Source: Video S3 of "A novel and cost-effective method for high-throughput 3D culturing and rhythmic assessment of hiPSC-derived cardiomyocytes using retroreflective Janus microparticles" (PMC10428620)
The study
The authors culture cardiomyocytes derived from human induced pluripotent stem cells (hiPSC-CMs) as 3D spheroids on PAMCELL R100 plates, which carry 100 µm adhesive pads of RGD-coated silica beads, and test whether reflective microparticles can be used to assess contraction.

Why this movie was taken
It belongs to a set comparing PAMCELL spheroids, AggreWell spheroids and 2D cultures, after 8 days of culture. No drug is mentioned for this set. Retroreflective Janus particles (about 1.5 µm silica, half metal-coated, carrying anti-connexin 43 antibody) were added for 1 h to bind the cell surface. They reflect white light back towards the source; the signal depends on particle angle. It is not a fluorescent or calcium signal. This is the "after analysis" version of the PAMCELL recording (Video S2 is "before"); the exact processing is not stated, but the methods use TrackMate in Fiji. Single panel, bright signal on black. Methods give a 20× objective, 10 frames per second and 1 min recordings; the playback timing of this file is uncertain. No scale bar or clock is visible.

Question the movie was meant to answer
Do the position and brightness of the reflective signals change over time, and if so, with what pattern?

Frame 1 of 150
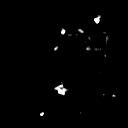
The cells here are human iPSC-derived cardiomyocytes, grown for 8 days as a spheroid anchored to an RGD-coated pad. They stay dark in this recording; only retroreflective Janus particles are visible, most of them presumably bound to cell surfaces. In such cells, a spontaneous action potential normally opens L-type calcium channels, calcium released from the sarcoplasmic reticulum lets myosin pull on actin, and the sarcomeres shorten until calcium is pumped away. Connexin 43 gap junctions pass the depolarisation between neighbours, so a well-coupled spheroid should contract almost as one body. The particles carry anti-connexin 43 and should ride on the moving membrane: displacement would report shortening, while brightness would report tilting of the half-metal caps, not calcium.

At this moment about a dozen reflectors mark scattered sites. In the unprocessed recording of the same field (Video S2) most lie on the spheroid, including the largest, irregular patch, probably a cluster of many particles. The topmost reflector and a few small lower and side ones lie just outside its compact body, so their attachment is less certain. Unequal brightness probably reflects cap angle, particle number and focus, so it cannot be read as connexin abundance. One frame cannot tell whether the tissue is relaxed or contracted; it sets the reference positions. Reflectors that shift together and return repeatedly would indicate coupled beating, whereas steady or unrelated movement would suggest drift or loose particles.

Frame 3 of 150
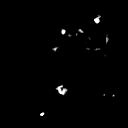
The spheroid probably has not yet begun a beat: most reflectors hold their positions, and in the unprocessed recording of the same frames (Video S2) the tissue body moves no more than the background. Brightness nevertheless changes in opposite directions from site to site. The thin reflector at the group's outer edge nearly doubles and the fainter one of the small pair brightens, while its partner, an inner reflector and the elongated one in the upper group dim. A lamp fluctuation would push all of them the same way. Very small surface tilts would not, because they turn some half-metal caps toward the light and others away.

The large cluster loses its outer tips and its central gap opens, probably because particles within it tilt differently, and a reflector beside the group changes shape and shifts slightly outward. Much of the change comes in the last step. It could be late settling from an earlier movement or independent wobble of particles, and cap angle evidently responds to changes too small to see as displacement. Without a return this is not yet a beat.

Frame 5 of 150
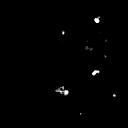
The spheroid probably contracts here: within one frame its surface tilts into a new pose and then largely holds it. In one step the elongated reflector in the upper group, the inner one on the far side of the group, the isolated lower one and one of the small pair go dark, the outer-edge one dims strongly, and a bent reflector lights up in a previously dark area. It has no nearby precursor, so caps there more likely turned toward the light than moved in. Over the next step it stays lit, and the lost ones stay dark.

The tissue also moves. A reflector on the spheroid's upper border dims and shifts toward its centre by about 1% of the spheroid's width. In the unprocessed recording of the same frames (Video S2) the tissue between the reflectors moves by a similar amount and draws together slightly, as shortening would do. The topmost reflector barely moves, but it lies just beyond the spheroid, so its stillness says nothing about the tissue.

The large cluster does not settle: its bright part switches from one side to the other, suggesting local rocking or loosely held particles on top of the shared motion. Nothing has yet returned to its starting pattern, so a beat remains unproven.

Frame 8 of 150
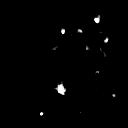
The spheroid is probably relaxing from its contracted pose, more gradually than it entered it. The bent reflector stays fully lit for one more frame, then thins and fades over the next two. Meanwhile the isolated lower reflector, the outer-edge one and one in the upper group light up at sites that match those lost earlier. This opposite, partly reversed pattern is the best support so far for a shared mechanical cycle, whereas drift alone would not restore lost reflectors.

The return is staggered: the lower site relights first, the upper ones one or two frames later. In the unprocessed recording (Video S2) the tissue, which had drawn together, moves back over the same frames, so the fast step fits shortening and the slow one relaxation, in which cardiomyocytes typically need time to pump calcium back into the sarcoplasmic reticulum. Brightness alone could not have identified the phase. The inner reflector on the group's far side recovers only faintly, and the large cluster fills into a compact patch, so particles still reorient locally. One partial return, possibly aided by a focus change, does not yet establish rhythm.

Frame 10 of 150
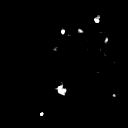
The spheroid surface is probably settling close to its resting pose, with most of the motion now spent. The bent reflector that marked the tilted pose continues to fade, leaving only a faint trace, while the relit lower reflector stays on and most bright upper ones hold their places. That fits a slow late relaxation, in which calcium clearance lets the last cross-bridges detach and the tissue recoil elastically, though there is no calcium readout here to confirm it.

Not every site follows this slow course. An inner reflector of the upper group stays lit for one frame, then goes almost dark in a single step while its neighbours change little. The large cluster gradually gains a notch on one flank. Local cap tilting or loose particle attachment explains these better than a new contraction of the whole spheroid. A repeat of the earlier multi-site switch is still needed to show rhythm.

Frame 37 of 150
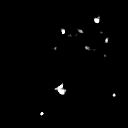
The spheroid is beating regularly: the multi-site switch seen earlier has recurred three times since frame 10, beginning at frames 14, 23 and 32, so beats are 9 or 10 frames apart. Each time the bent reflector appears abruptly, the isolated lower reflector and one in the upper group go dark, and the pattern then reverses. In the latest cycle the bent reflector and the dark lower site start one frame ahead of the upper site's loss, and recovery follows over a few frames, the lower site first. A random focus change or loose particle would hardly reproduce this, so coupled excitation and contraction, with a quick shift and slower recoil, is the simplest explanation.

The large cluster also breaks up, fills into a compact patch and regains its notch each time, so its rocking, which I put down partly to loose attachment, is probably largely beat-driven. The main reflectors return to their sites after each beat, suggesting firm particle binding and a well-anchored spheroid. An inner upper reflector is brighter than before, but it flickers within the cycle. Uncertain playback timing prevents conversion to a beat rate.

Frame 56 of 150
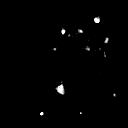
The spheroid is still beating in the same mechanical pattern, with further beats beginning at frames 42 and 51. In the latest, the upper group largely darkens in one step, the isolated lower reflector goes out and the bent reflector appears. That reflector then fades over about four frames as the others return. Such broad, near-simultaneous switching at the same sites fits coupled contraction and slower recoil. Main reflectors return to their positions, so the spheroid shows no obvious drift or progressive deformation.

The large cluster changes with the phase of the beat: it is compact after recoil, then gains a notch and a central gap before the next switch. In the unprocessed recording (Video S2) the tissue has almost stopped moving by then, so this slow change is probably a small tilt of the surface or of individual caps rather than large continued recoil.

Relighting order now varies, with an upper reflector largely recovered while the lower one is still faint. A small lower-edge reflector, dark at the same phase at frame 37, is lit now. It also brightens during each switch, but the same-phase difference points to a slight cap reorientation rather than stronger contraction.

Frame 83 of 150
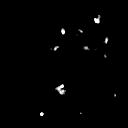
The spheroid keeps beating with its established pattern, with beats beginning at frames 61, 69 and 78 and no sign of drift or lost coupling. In the latest, the isolated lower reflector and one in the upper group again go dark as the bent reflector appears and the large cluster shrinks to a small ring. The lower site relights first, the upper one a frame later, while the bent reflector takes a few frames to fade, which fits quick shortening and slower relaxation.

The small lower-edge reflector adds to my frame 56 note: it is nearly dark before the switch, brightens during it and dims afterwards, so it follows the beat as well as showing the slower change in resting brightness I described there.

Two changes outlast the beat phase. The inner reflector on the group's far side is now brighter and more elongated for most of the cycle, and the large cluster refills to only about 70% of its usual peak after the frame 78 beat. Individual caps have probably turned slowly on the membrane, or settled with a slight surface remodelling. Since the sites hold their places, this says little about contraction strength. The uppermost reflector's side tip comes and goes irregularly, so it is not such a change.

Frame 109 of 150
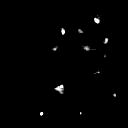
The spheroid is still beating with the same multi-site cycle and has not drifted, so excitation, cell coupling and anchorage have probably held. Beats begin at frames 88, 97 and 106, about nine frames apart, but uncertain playback timing prevents conversion to a beat rate.

In the latest beat, deformation builds over two frames. The lower reflector and much of the large cluster's usual outline vanish as the bent reflector appears; an upper-group reflector first dims, then goes dark. The lower site soon relights, the upper group follows, and the bent reflector nearly drops out. In other human stem-cell cardiomyocyte sheets, conduction runs at about 3.5 to 20 cm/s (PMC5339708, PMC5570338), so it would cross a spheroid on a 100 µm pad in about 3 ms or less. This stagger therefore probably reflects local curvature and cap angle rather than a travelling excitation wave.

The cluster has changed more than the beat. Its peak is now a little over half of its early level, and it erodes before each switch to a small fraction of its earlier resting signal, while the far-side inner reflector has brightened. In the unprocessed recording (Video S2) the tissue still moves by a similar amount and overall brightness is steady, so slow turning, loss or covering of particles explains this better than weaker contraction or recoil.

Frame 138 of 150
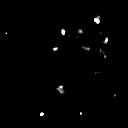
The spheroid is still contracting as a coupled unit, with beats beginning at frames 115, 125 and 134, and sites, pattern and interval preserved. In the latest, the large cluster erodes to a small remnant, then the surface switches: the bent reflector appears while several upper-group sites and the isolated lower one dim. The dim pose holds for a second frame before most sites recover and the cluster partly fills, while the bent reflector fades over about three frames. Reflectors keep their sites while brightness cycles, so local surface tilting probably dominates over lateral shortening in this readout, although in the unprocessed recording (Video S2) the tissue shifts by about 1% of the spheroid's width.

Slow turning of individual caps, or slight remodelling, probably accompanies the beat. The bent reflector now reaches less than half its usual brightness, although the tissue moves about as far as before, so its caps have probably turned rather than the contraction weakened. A faint chain now shows below the outer-edge reflector, and the far-side inner reflector is bright. A remote reflector, dark at frame 109, lights before the switch and persists irregularly. It lies well beyond the spheroid's compact body, so it may be a loosely held particle. None of this shows altered contraction strength.

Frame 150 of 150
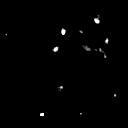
The spheroid makes one more coupled contraction, beginning at frame 144. Before it, the large cluster erodes to a thin streak while the outer-edge reflector narrows and the chain below it brightens. In a single step two bright upper reflectors, the isolated lower one and the cluster nearly vanish as the bent reflector appears, weakly. The outer-edge reflector brightens in that same step, though at most earlier beats it dimmed. The bent reflector, which lights at every beat as the others darken, is the better evidence that neighbouring patches of membrane tilt in different directions during one contraction. Within about three frames most sites recover; the cluster then erodes again and the chain returns, although in the unprocessed recording (Video S2) the tissue is nearly still by then. Small late tilts or cap turning are likelier than large continued recoil.

The remote reflector, beyond the spheroid, goes nearly dark around this switch and relights during recovery. One such dip could be chance, so whether it follows the beat or is loosely held remains open.

Over the movie, brightness cycles about every nine frames while sites shift only slightly and return. This supports regular, well-anchored beating, but does not measure force, calcium or connexin 43 function.

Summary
These hiPSC-derived cardiomyocytes form an anchored spheroid that very probably beats spontaneously as a coupled unit. In such cells, depolarisation spreads through gap junctions, calcium triggers actomyosin shortening, and calcium removal allows relaxation. The movie shows only the mechanical end of this chain, mainly as surface tilting reported by bound Janus particles.

The first switch comes around frames 4-6: several reflectors go dark, a bent one lights up, and most sites recover within a few frames. Sixteen such switches begin between frames 4 and 144, 8 to 10 frames apart and 9.3 on average. If the file kept 10 frames per second, that would be about 64 beats per minute, but its timing is uncertain. The unprocessed recording of the same frames (Video S2) identifies the phase: tissue draws together while the bent reflector is lit, then moves back over about five frames, while the background stays still. The switch is therefore contraction and the slower recovery relaxation.

The rhythm holds to frame 150, but the cluster's signal does not. From about frame 78 its peak falls to little more than half, and it fades earlier within each cycle. The bent reflector weakens in the last two beats, while the far-side inner reflector grows brighter. Tissue motion and overall brightness in Video S2 stay similar, so slow changes in particles or local surface, rather than weaker beating, explain this best.

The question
Brightness clearly changes with time, in a regular, repeated pattern shared by distant sites. Frames 3-8 show one switch and recovery; the beats before frames 37, 56, 83, 109, 138 and 150 show its recurrence with nearly even spacing. Some sites brighten as others dim, which fits surface tilting better than lamp flicker.

Position changes too, but little. A reflector on the upper border moves inward at every beat by about 1% of the spheroid's width and returns, and Video S2 shows similar movement in tissue between reflectors, so this is not only caps lighting. There is no net drift. The topmost reflector stays still, but it lies just outside the spheroid. The movie supports regular contraction, but does not measure force, calcium or connexin 43 function, and cannot rank this spheroid against other cultures.

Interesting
1. The cluster's signal weakens and its bright phase shortens from about frame 78 while the beat interval hardly changes. Particles may be turning, detaching or being internalised, or the resting surface may be remodelling. The trend is clear, its cause is not. Longer recordings with a membrane dye, and spheroids whose beating is reversibly blocked, would separate particle from tissue changes.

2. Sites respond oppositely: at every beat the bent reflector brightens as upper and lower ones dim. The outer-edge reflector is less consistent; it brightens at the last switch but usually dims first, then brightens during recovery. Contraction may bend the surface differently from place to place, perhaps following myofibril direction. I am sure of the pattern, unsure of the cause. Surface-height imaging with sarcomere staining could test it.

3. The cluster's lower edge extends briefly at many switches (near frames 6, 24, 61 and 107). Part of this is probably real lateral motion, because surrounding tissue in Video S2 moves the same way; but the reflector's shift is larger, so other caps tilting into view probably add to it. Faster recording of angle-independent fluorescent beads on the same membrane, with calcium imaging, would separate these and relate the motion to excitation.

